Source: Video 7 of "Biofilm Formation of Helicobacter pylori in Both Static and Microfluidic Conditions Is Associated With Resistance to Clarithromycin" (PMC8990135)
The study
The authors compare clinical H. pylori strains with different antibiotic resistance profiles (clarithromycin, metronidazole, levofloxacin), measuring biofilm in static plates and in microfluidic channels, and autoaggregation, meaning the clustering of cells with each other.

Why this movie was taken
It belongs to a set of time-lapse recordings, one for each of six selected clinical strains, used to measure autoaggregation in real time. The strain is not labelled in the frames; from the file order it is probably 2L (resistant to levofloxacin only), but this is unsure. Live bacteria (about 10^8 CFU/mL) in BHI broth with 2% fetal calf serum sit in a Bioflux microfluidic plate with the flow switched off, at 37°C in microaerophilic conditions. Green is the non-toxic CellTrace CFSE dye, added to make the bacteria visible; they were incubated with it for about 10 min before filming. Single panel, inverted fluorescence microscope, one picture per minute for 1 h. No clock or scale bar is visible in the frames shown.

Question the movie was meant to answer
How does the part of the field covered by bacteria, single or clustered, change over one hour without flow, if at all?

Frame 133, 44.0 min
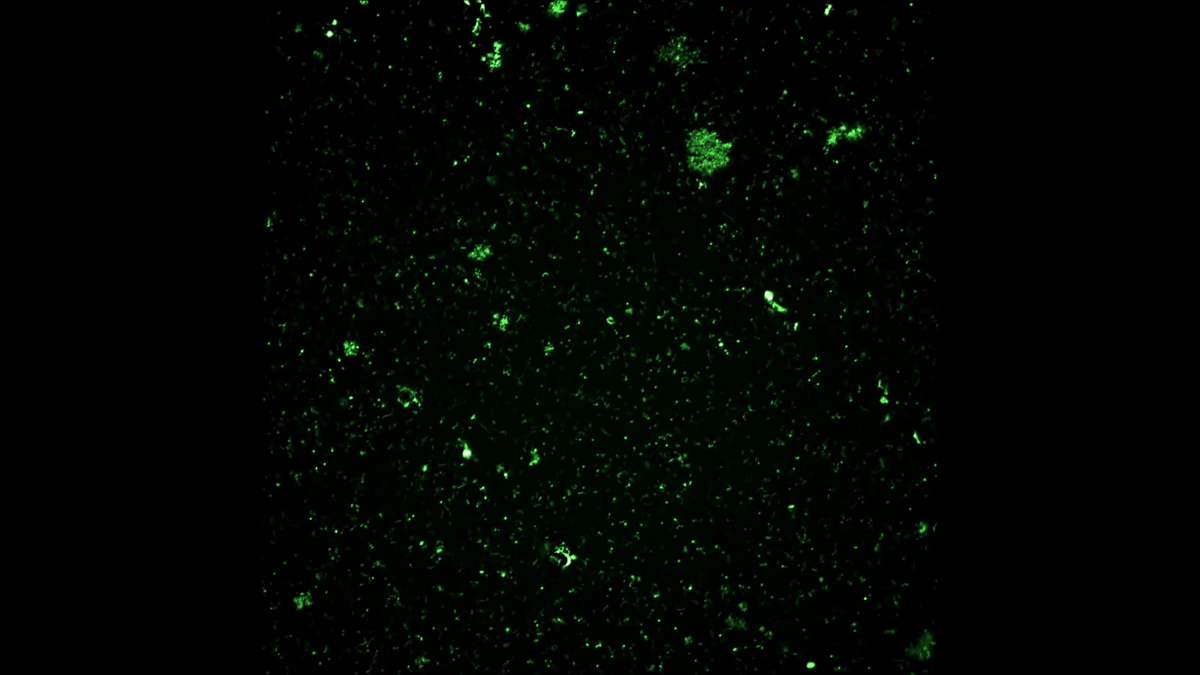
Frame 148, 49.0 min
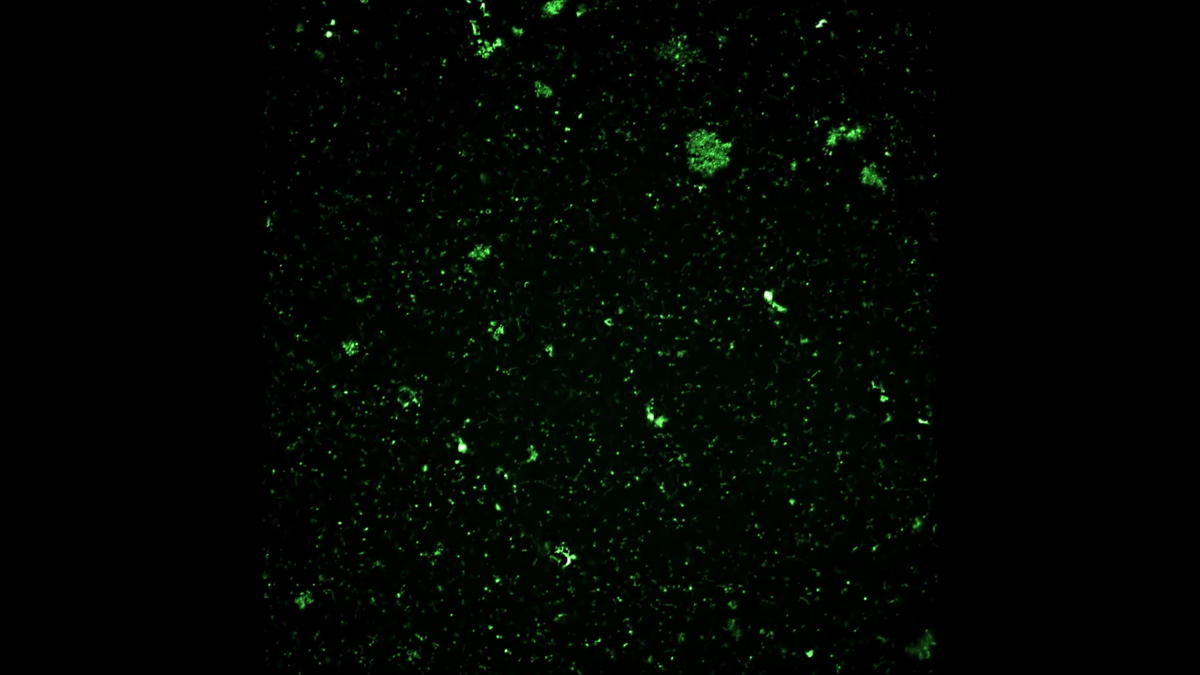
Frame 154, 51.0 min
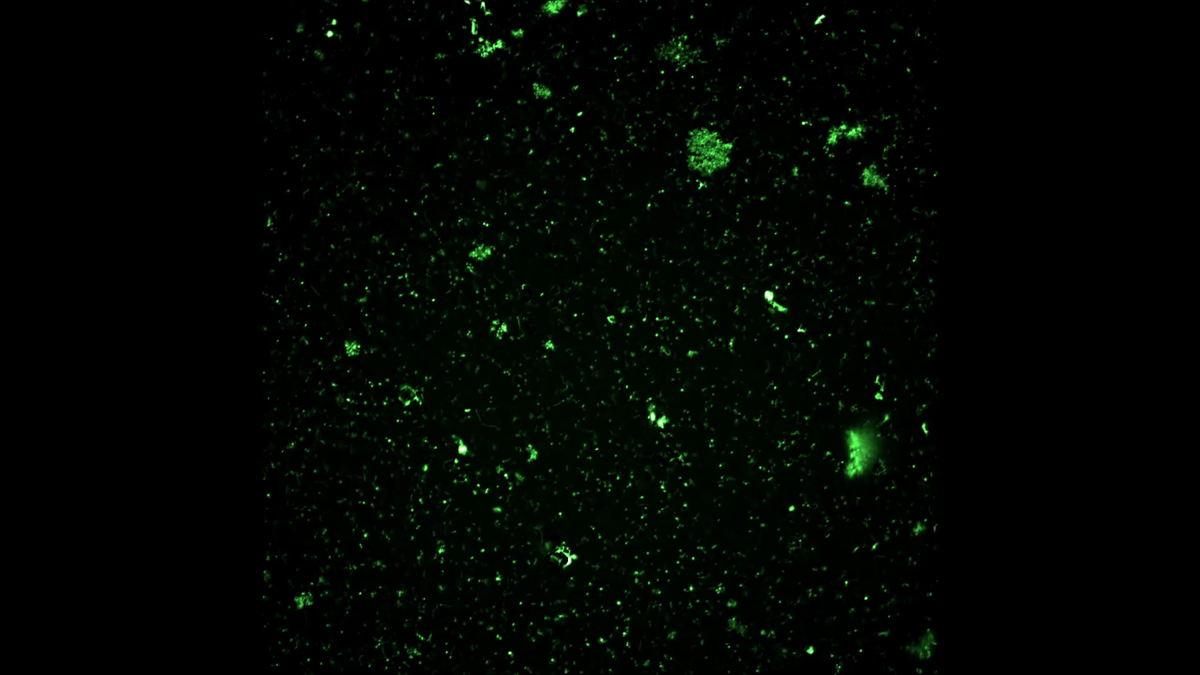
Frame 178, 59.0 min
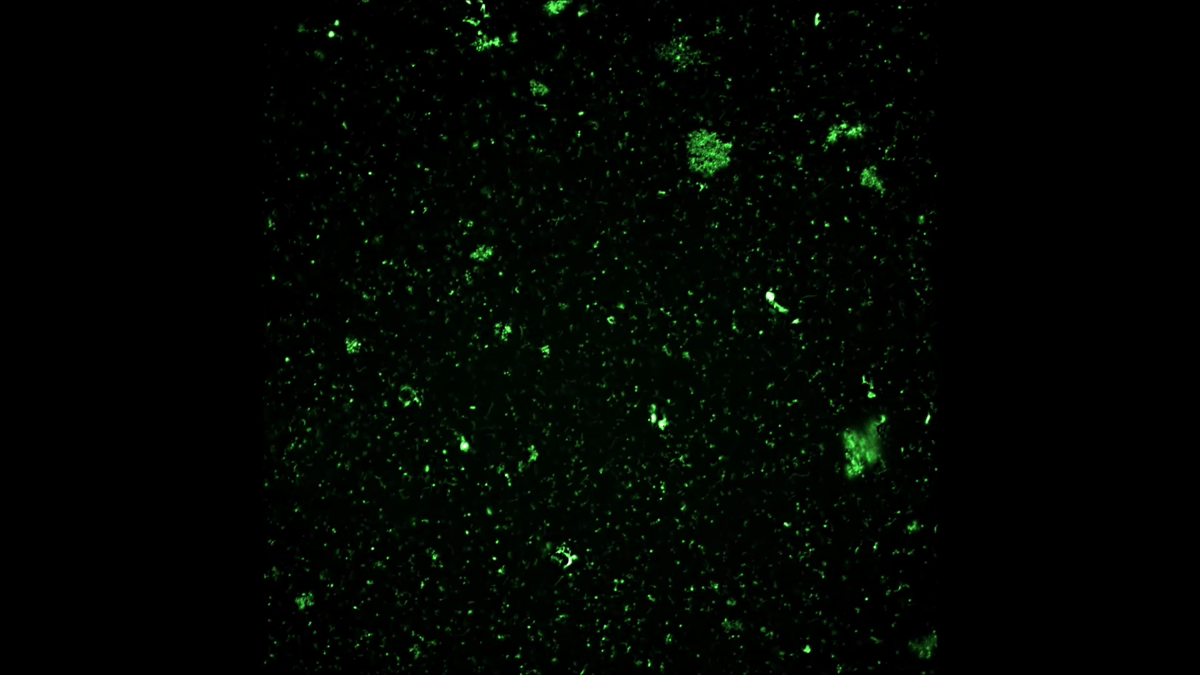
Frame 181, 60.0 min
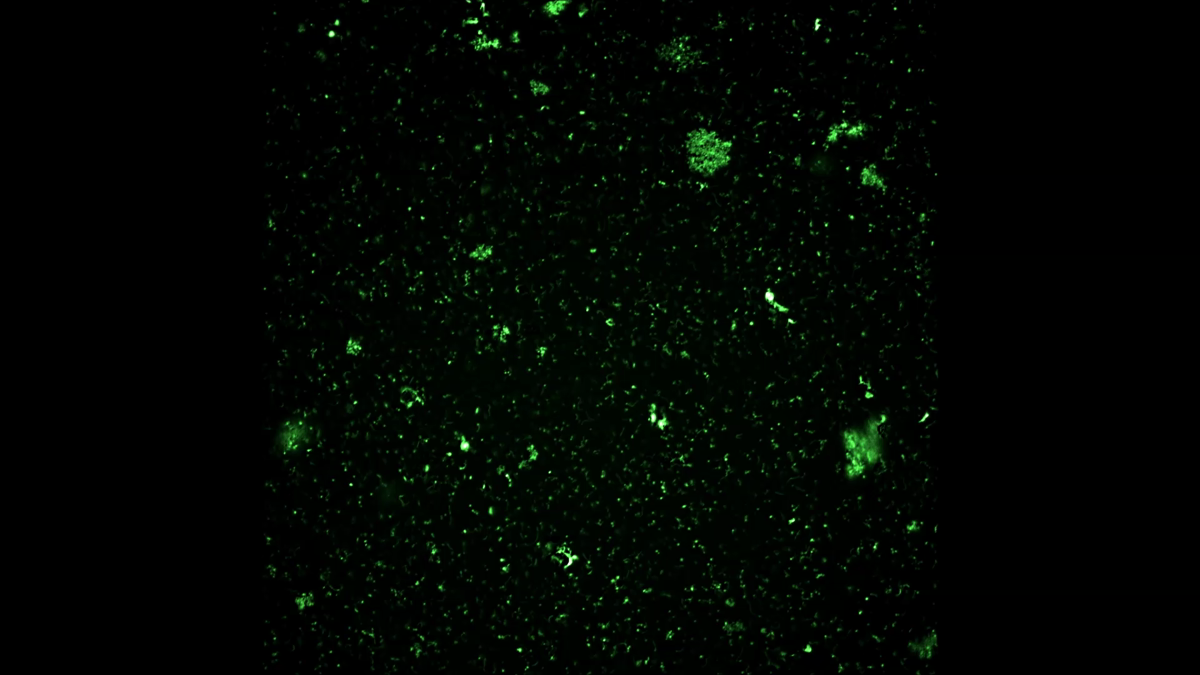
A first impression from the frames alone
The thickest aggregates reach the plane last. Both appear as hazes where only scattered cells lay shortly before, and neighbouring cells are not visibly depleted. Larger aggregates should sink faster (established physics), so a single starting suspension should deliver them first. Late arrival suggests aggregates grow in suspension during the hour, detach from the channel roof or walls, or slide in from outside the field. The first of these would mean autoaggregation happens above the imaged plane and is largely missed by a single-plane area measurement. This rests on two events in one field.

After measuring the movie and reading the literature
Bacterial clumps appear whole, not largest last
In still fluid, whole clumps of the stomach bacterium H. pylori keep appearing on the filmed surface throughout the hour, probably falling from above, but the largest come late in only one of six strain movies.

The question was whether the thickest H. pylori clumps reach the floor of a still channel last, and whether this means that clumps grow out of sight.

The tests that could tell where the clumps come from (depth stacks, roof imaging, killed cells) cannot be run on these movies, and the size-order claim failed where it could be tested. Arrival size rises with time in 1 of 6 movies, this one (rho 0.60, n 15), and is flat or slightly reversed in five. Even here it changes with settings and leans on the two named clumps, and the second-largest clump is present from the start. Chance in a sparse field is the simplest reading.

The right-edge event itself is real. Nothing is there at 49 min; a tilted, blurred slab lies there at 50 min and sharpens by 53 min, with about 224 single-spot equivalents of fluorescence. The left-edge haze is seen only in the last image. At least eight smaller clumps appear in the same way from 9 min on.

Whole clumps arriving is the common feature: 361 arrivals across six movies, against 41 when the movies are run backwards, and 81 against 1 for clumps of 300 px or more. Arrival through focus is less general. First images are blurrier than the control in 4 of 6 movies, including this one (8 of 14 against 1 of 14), but not in Videos 5 and 10; in total 94 of 242 against 33 of 242. Positions stay within 10 px in 190 of 242. Large clumps give at most 2 min of haze, small ones up to 6 (pooled); this movie alone shows no such relation. Falling from above fits best but is inferred.

The source is undecided. Correcting for free floor, arrivals fall in 3 of 6 movies and do not in 3, so neither a draining store of ready-made clumps nor growth during the hour is excluded. Roof release and carriage from the wells stay open too.

One practical point remains. The authors call area covered 'autoaggregation'; their 2L curve steepens after 40 min (Figure 5A). In this movie 0.71 of the 0.89 points gained from 40 to 60 min lie in aggregates, largely clumps that arrived whole. Figure 6 shows 1-h aggregates but not how they arrive. Nearest known is H. pylori aggregation in liquid culture (PMC13393416); that autoaggregates settle is textbook. This is an ordinary process with a caution about the assay, shown in one movie.

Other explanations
1) Growth in suspension during the hour, then falling. For: short haze, positive size trend in 1 of 6 movies, arrival rate not falling in 3 of 6. Against: no size rise in 5 of 6; large clumps at 0 min in all six. After correcting for free floor, arrivals per 20 min fall in 3 of 6 (Video 6: 31.8/25.2/18.5; 8: 37.6/37.4/27.3; 9: 27.9/23.5/15.1) but not in Video 5 (22.0/22.2/23.6), 7 (6.6/3.4/7.2) or 10 (120.7/118.2/134.9). The rates therefore do not exclude growth. About 25%. 
2) Release from roof or walls: roof not imaged; untestable. About 10%. 
3) Transport from the wells higher in the channel, then falling: not excluded. About 10%. 
4) Sliding along the floor: 190 of 242 arrivals stay within 10 px; under 5% for the right-edge clump (7.6 px). Not excluded for the 52 that moved further. 
5) Slow falling from 0 min: short haze argues against; very diffuse hazes would be lost in clipped dark pixels. About 5%. 
6) Assembly in the plane from neighbours: whole clump in one image, no visible depletion; under 2%. 
7) Focus change or splice: neighbours stay sharp, image shift 1-3 px; under 1%.

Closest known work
Nearest opened: PMC13393416 (passages). Same: H. pylori aggregates form in liquid, can join distinct cells, and are assessed partly by settling. Differs: 24-h shaken culture, no time-lapse of arrival. PMC4807362 (passages): preformed P. aeruginosa aggregates landing on a surface; different species and question. Abstract only: PMC6605025 (autoaggregated bacteria settle in tubes), PMC4774936 (simulated biofilms from preformed aggregates), PMC9966259 (B. subtilis in suspension). Left as new: counts of H. pylori clump arrivals, their size and timing, and the share of a coverage curve that they supply in one movie.

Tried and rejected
Rejected: size rising with time as a rule (1 of 6). Withdrawn: falling arrival counts as evidence for a draining store; after free-floor correction only 3 of 6 fall and Video 10 does not. Narrowed: blur before landing in all movies; it beats the control in 4 of 6. Lead time against size is absent in this movie (rho -0.08) and not significant in Video 9 (p 0.066). Faint haze 12 min before: nothing above about 2 grey levels for the large clumps, but 12-44% of pixels are clipped to zero. Spot counts (497 to 1470) may include early dye uptake. Cannot be run here: depth stacks, roof imaging, killed cells, adhesin mutants, replicate fields of the same strain, speeds in um/s (no scale). Late detection suffers in crowded movies (free floor 0.26 at the end of Video 10).

